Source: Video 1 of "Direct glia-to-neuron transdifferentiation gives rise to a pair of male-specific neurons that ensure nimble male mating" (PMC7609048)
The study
The authors examine the PHD neurons, a left-right pair of neurons in the tail of the male nematode Caenorhabditis elegans: where they come from, what they connect to, what activates them and what they do in male behaviour.

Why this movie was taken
It belongs to a set recording PHD activity in males of different genotypes and treatments; this is the wild-type male. The animal is glued along its body to an agarose pad, without anaesthetic, and no stimulus is applied. Small tail and spicule movements remain possible. The transgene oig-8prom::GCaMP6f::sl2::rfp puts two fluorophores in the PHDs: GCaMP6f, a calcium sensor that brightens when calcium rises, and RFP, a calcium-independent reference for movement and focus. Layout: the same field in two greyscale channels, GCaMP left and RFP right; the label "PHDs" marks the neurons in the left channel. 63x objective; recorded at 20 frames per second, played at 100; the printed clock runs from 0 to 174 s. No scale bar.

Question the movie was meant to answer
Does calcium in the PHD neurons change over time in a restrained male without applied stimulation, and if so, when?

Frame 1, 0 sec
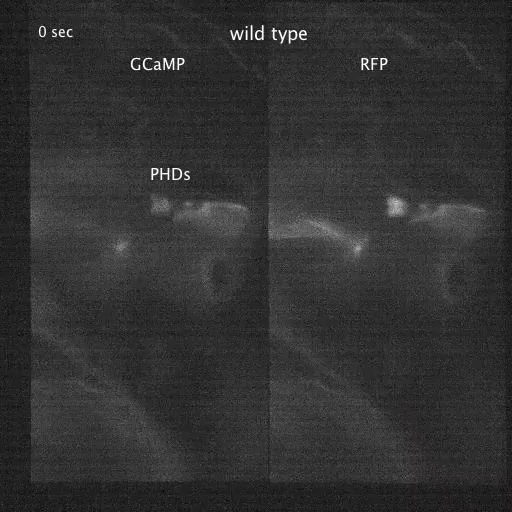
The PHDs are a left-right pair of sensory neurons in the male tail. Other work shows that they arise during sexual maturation, when male phasmid socket glia (PHso1) convert directly into neurons, and that they carry ciliated dendrites and connect to male mating circuits. In a neuron like this, a stimulus would open membrane channels, depolarize the cell and let calcium in through voltage-gated channels, helping drive transmitter release. GCaMP6f brightens when it binds that calcium, whereas RFP, made from the same transcript, does not, so a rise in GCaMP alone would indicate activity rather than a cell sliding into focus. With the male glued down and unstimulated, the experiment asks whether the PHDs still become active, spontaneously or perhaps when the tail or spicules move internally.

At the start, the PHDs are probably near resting calcium: the compact cell-body signal beneath the label is faint in GCaMP but distinct in RFP, so the reporter is expressed and the cell is in view. The two somata cannot be resolved separately here. Brightness cannot be compared directly between channels, so this is only a baseline. Nearby tail structures glow in both channels, probably partly from autofluorescence, and are not themselves evidence of PHD activity.

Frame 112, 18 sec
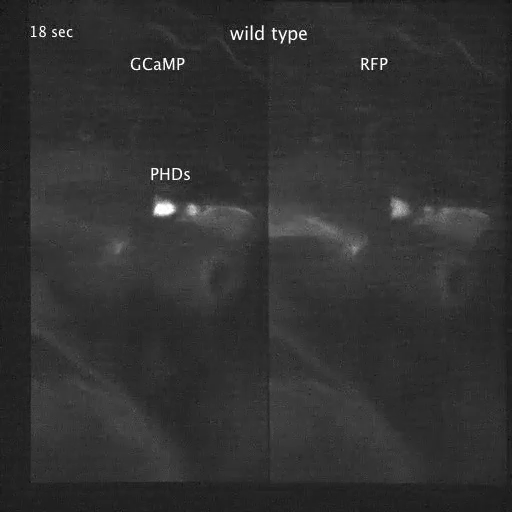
The PHDs become active without any applied stimulus, first together and then largely one at a time. At about 1 s GCaMP brightens within a second through the whole cell-body signal and in a small compact spot beside it. At about 3 s the half nearer the ring-like tail structure, probably one PHD soma (the inner one), surges alone to saturation by about 5 s, while the outer half barely changes. The inner soma stays intense to about 9 s, falls to a much dimmer level by 15 to 16 s, then surges again just before 18 s. RFP changes little, so focus or movement cannot explain swings this large.

Repeated depolarization probably opens voltage-gated calcium channels, with pumps and buffers then clearing the calcium. Each slow swing could contain several shorter inputs, since bulk cytoplasmic calcium recovers over seconds.

A rounder body next to the compact spot brightens after the inner soma, reaching its peak near 8 s with no matching RFP rise. It could be a swelling of that cell's process, a second compartment beside the spot.

The tail jerks by a fraction of a cell width between about 2 and 3.5 s, just as the inner soma surges. Internal movement is therefore a candidate trigger there, but no comparable jerk accompanies the rise at 18 s, so circuit or intrinsic drive remains possible.

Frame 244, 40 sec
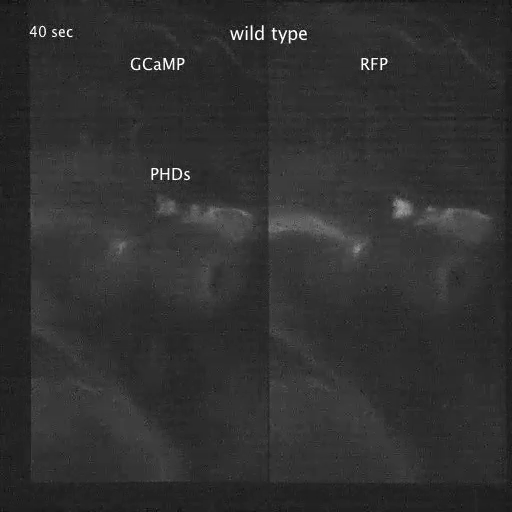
The inner PHD comes out of its second large calcium rise and both cells return to a quiet state. GCaMP in that soma is saturated until about 24 s, falls steeply through 26 and 28 s, and is near its starting level from about 33 to 40 s. RFP stays distinct, so calcium has fallen and the cell has not left focus. The outer soma brightens only modestly at the peak, which may be partly light spreading from its bright neighbour. Saturation could hide the moment when the decline began.

Calcium entry has probably dropped as the membrane repolarizes, leaving pumps and exchangers to move calcium out of the cytoplasm and into stores. The smooth fall, without a new rise, suggests that little fresh drive arrived.

The rounder body beside the soma also fades, but its half-fall comes roughly 4 s after the soma's. Fixed autofluorescence would not follow the neuron's calcium, so it probably belongs to a PHD, though its slower fall suggests a compartment that clears calcium less quickly or keeps receiving some. Nearby tail structures shift only slightly, so neither internal movement nor intrinsic activity can be singled out as the trigger.

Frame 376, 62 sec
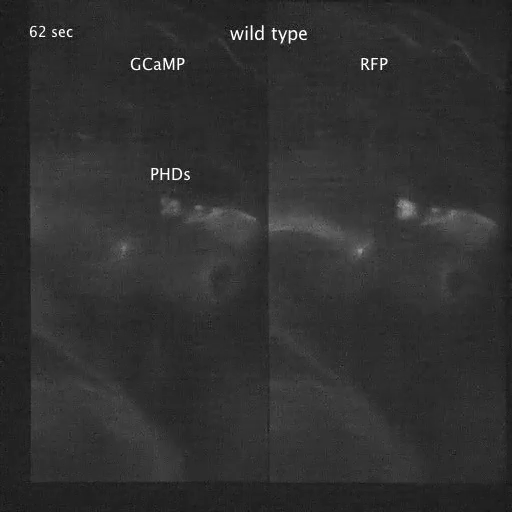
The PHDs stay quiet through this interval. GCaMP in the cell body remains faint and near its starting level in every sampled view from 40 to 62 s, while RFP in the same cell stays distinct, so the silence is not loss of focus. The earlier rises took many seconds to fade, so another of that size would probably have been caught, although a small or brief event could be missed.

With the quiet that began at about 33 s, the neurons have now gone nearly 30 s without a visible rise, so their activity is episodic rather than a regular rhythm at the pace of the first two events. At rest, potassium and leak conductances probably hold the membrane below the range that opens many calcium channels, while pumps keep calcium low.

The tail drifts slightly in both channels without a calcium rise, so slow displacement this small does not appear sufficient to activate the PHDs. A faster or more local internal movement, or intermittent circuit or intrinsic drive, remains possible.

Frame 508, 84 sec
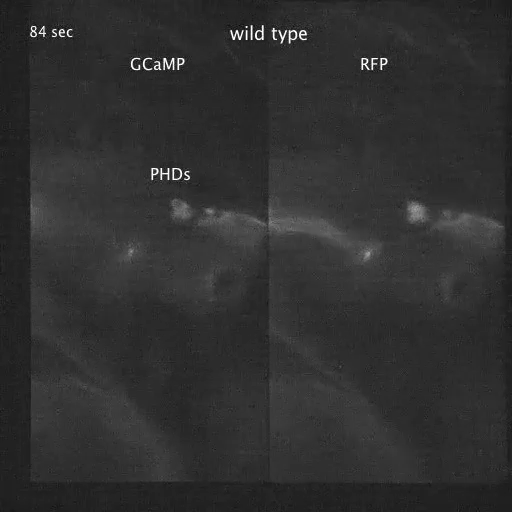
The quiet ends with two small calcium rises, neither approaching the first large ones. At about 64 s GCaMP in the outer PHD soma and in the compact spot jumps together in under a second, then fades over several seconds. A second, slower rise in the same two places builds from about 76 to 79 s and has mostly faded by 84 s. RFP does not brighten and the inner soma changes little, so this is probably weak depolarization of one PHD, the partner of the cell that dominated the opening rises. The shared jump supports the compact spot being a process of the outer cell.

No tail movement stands out at the 64 s rise, so this event could come from circuit input or intrinsic excitability, or from a movement too local to see. About 4 s later the tail shifts by roughly a third of a cell width between 67 and 70 s, without a comparable somatic rise. Even a fairly quick displacement of the whole tail therefore does not reliably excite the PHDs, probably because it deforms their endings little.

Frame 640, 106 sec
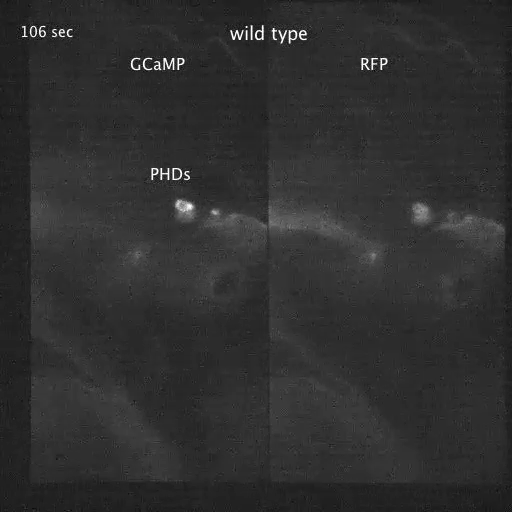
The PHDs become strongly active again, about 70 s after the inner cell's second large rise had faded. This time the outer soma leads: its GCaMP stays fairly low through 99 s, creeps up from about 101 s, then steps up sharply near 105 s and is bright at 106 s. RFP does not brighten, and the inner soma gains only slightly, which light spreading from its neighbour could explain. The weak rise near 79 s had faded, so it was not the start of this event.

The compact spot responds first: its GCaMP signal is bright by 102 to 103 s, when the outer soma has only begun to brighten, and is already dimmer when the soma steps up, with no matching RFP change. If the spot is a process of the outer cell, calcium probably rose there first because a thin process fills faster than a soma, or because drive began there.

The tail is already drifting slowly from about 97 s, before the spot brightens, and an elongated internal structure, perhaps a spicule, moves at about 104 to 106 s, close to the somatic step. Movement could therefore have contributed, but nothing in the timing shows that it started the event.

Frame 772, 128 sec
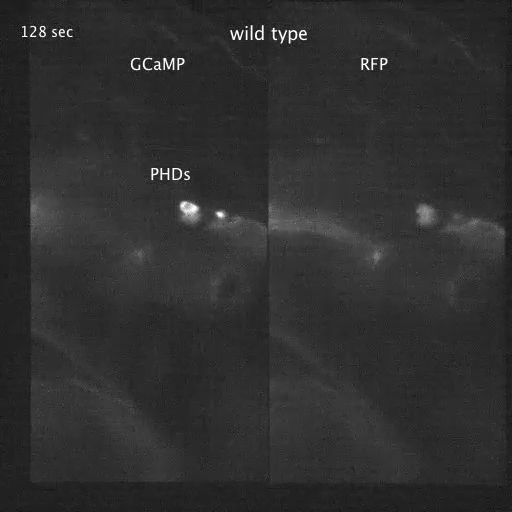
Both PHDs now fire together, and then the outer one fires again. Near 109 s GCaMP surges within about a second in the outer soma, the inner soma and the compact spot, so a shared drive or coupling between the cells probably recruited both. Both somata fall from about 111 s to much lower levels by 121 s, with a small extra rise in the outer cell near 119 s. The outer soma and spot then climb again in two quick steps, at about 123.5 and 125 s, and remain intense to 128 s, while the inner soma gains much less. RFP stays nearly steady. The outer soma is still brighter than in the long quiet period when it rises again, so the new entry probably begins before pumps and buffers have cleared the first load.

The compact spot steps up together with the outer soma in these surges, without a resolvable lead. This fits a process of that cell, but gives no new evidence that drive starts there.

The clustering suggests a drive that persists or recurs for tens of seconds, perhaps circuit input or internal movement. The tail only drifts slowly and no sharp movement coincides with the steps, so the trigger remains unresolved.

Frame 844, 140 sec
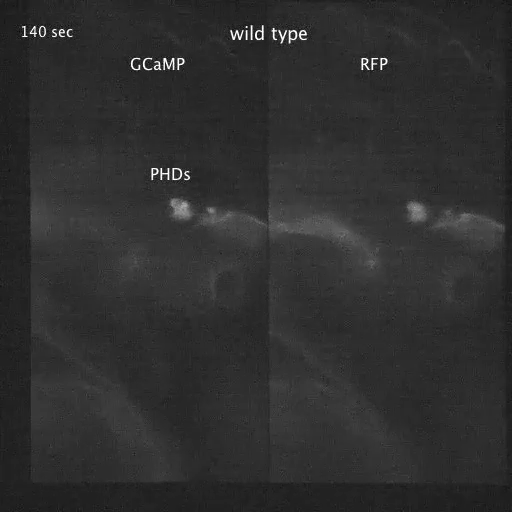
The outer PHD comes down from its latest calcium rise. GCaMP in its soma drops sharply just after 128 s, falls more slowly to about 136 s, then levels off to 140 s still above its brightness in the long quiet period. The inner soma also declines modestly. RFP does not fall with them, so this is calcium leaving the cytoplasm as drive weakens and pumps outpace entry. The slow tail probably reflects buffered calcium still being cleared, though weak continuing input could also hold it up.

The compact spot stays bright to about 132 s, after its soma has lost most of its signal, and is only weak by 140 s. If it is a process of the outer cell, it does not simply clear calcium faster than the soma; local entry may have outlasted the somatic drive.

Between about 137 and 140 s the tail snaps back by roughly half a cell width, the fastest movement so far, and an elongated internal structure, perhaps a spicule, begins to change shape and focus. GCaMP in the somata rises at most very slightly at that moment, which a focus change could explain. Movement of the whole tail, even when abrupt, thus fails to produce an immediate strong response.

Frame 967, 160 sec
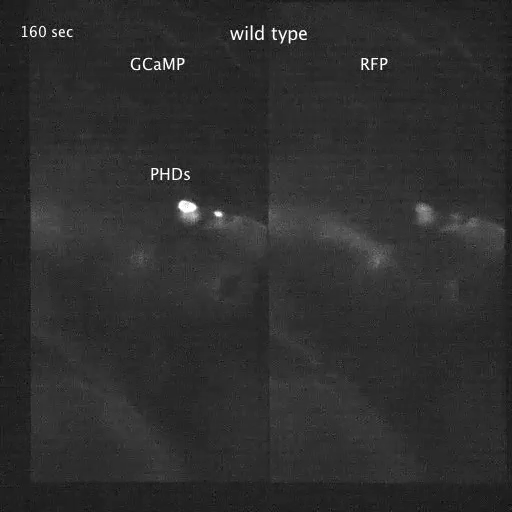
The outer PHD fires strongly again after about 17 s of relative quiet. GCaMP in its soma sinks to its lowest level of this interval near 150 to 152 s, climbs gradually from about 153 s, then surges to saturation between 158 and 159 s. RFP does not brighten, so calcium built up slowly before the main event. That ramp suggests gathering depolarization which finally opens many voltage-gated calcium channels, though slowly increasing input would look the same.

The inner soma gains far less, although RFP spans both halves. The left and right PHDs probably overlap here, with one responding much more strongly, and part of the inner gain may be light from the saturated neighbour. The compact spot fluctuates during the ramp and jumps with the outer soma at 158 s, without leading it, as expected for a process of that cell.

The elongated internal structure finishes changing by about 142 s and changes again near 149 s, both without a large calcium rise, while the whole tail creeps slowly back after its earlier snap. No distinct movement stands out at the surge, so the trigger remains unresolved.

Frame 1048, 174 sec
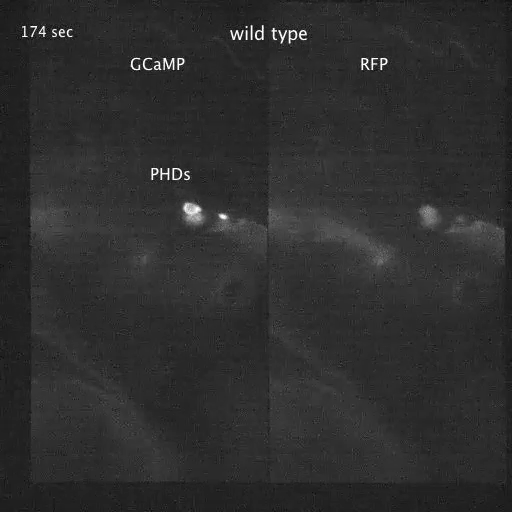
The outer PHD fires once more with no applied stimulus. GCaMP in its soma stays near saturation to about 162 s, falls through 169 s, surges again within about a second near 170 s and is already lower at 174 s. RFP stays nearly steady, so renewed calcium entry interrupts clearance. The compact spot dims and recovers with it, consistent with a process of the same cell.

As the outer signal falls, it resolves into a bright rim around a dimmer centre, probably cytoplasm around a nucleus holding less GCaMP. This favours a whole soma there and the partner beneath it. The inner soma swings less but partly on its own schedule: it brightens near 164 to 165 s while the outer cell is falling, and again near 172 s while the outer cell is level. Stray light from the outer soma cannot explain that, so both PHDs appear active now, unequally.

Across the movie the inner cell dominated the opening rises, both fired near 109 s, and the outer cell has dominated since. Large rises come at irregular intervals, from about 12 s to more than a minute apart. The tail moves little around the last surge, leaving unseen internal movement, circuit input or intrinsic excitability as possible triggers.

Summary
The PHDs are paired, ciliated male tail neurons wired into mating circuits. Depolarization probably opens voltage-gated calcium channels, and buffers and pumps then clear the calcium that enters. GCaMP6f reports this cycle, while RFP checks that the cells remain in view.

The cell-body signal holds two halves with different time courses, probably the two PHD somata. Both brightened briefly at about 1 s. The inner one then rose strongly at 3 and 18 s and was near baseline by about 33 s. Both stayed quiet until a small rise of the outer cell at 64 s and another near 79 s. The outer cell became strongly active from about 105 s, both surged near 109 s, and the outer one rose again at about 124, 158 and 170 s and was still bright at 174 s.

Large rises took about 1 to 2 s, sometimes after a slower ramp, and fell over roughly ten seconds. RFP changed only by small amounts during them and otherwise declined slowly, probably by bleaching. The tail drifted throughout and moved abruptly near 3, 68 and 138 s. Only the first of these movements coincided with a large rise.

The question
Yes: PHD calcium changes repeatedly in this restrained, unstimulated male. GCaMP is faint at 0 and from 40 to 62 s and rises strongly near 3, 18, 105, 109, 124, 158 and 170 s, while RFP shows no comparable change. Activity is therefore episodic and irregular, and the two cells share some events but not others.

Saturation hides peak heights, light spreads between the overlapping somata, and focus shifts slightly. One animal cannot show how typical this pattern is. The movie also does not show whether small tail or spicule movement, circuit input or intrinsic excitability drives it. In the companion recordings, two males with silenced muscle mostly showed a steady decline in GCaMP with at most slight bumps, whereas an unc-51 male without the silencing transgene still showed several brief rises. That points toward a muscle-dependent drive, but these are single recordings.

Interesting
1. The left and right PHDs appear to be activated separately: the inner soma surges alone at 3 s, the outer alone at 105 s, and both at 109 s. Confidence is moderate to high for separate activity and moderate for identifying the halves as the two cells. Confocal ratio imaging of both somata, or labelling only one, would settle it.

2. The compact spot brightens about 3 s before the outer soma's sharp step near 105 s, but rises together with it in the later surges and outlasts it after 128 s. It may be a process of the outer cell that sometimes receives drive first. Confidence is moderate for the single lead and low for its cause. Tracing the spot with a membrane marker and imaging it rapidly in three dimensions would test this.

3. Abrupt whole-tail shifts near 68 and 138 s brought no large response, yet the recordings with silenced muscle suggest that muscle activity matters. Specific local contractions, perhaps of spicule or tail muscle, could be what the PHDs sense. Confidence is low. Recording PHDs and muscle calcium together, with spicule movement tracked in many males, or blocking synaptic transmission, would separate movement from circuit drive.

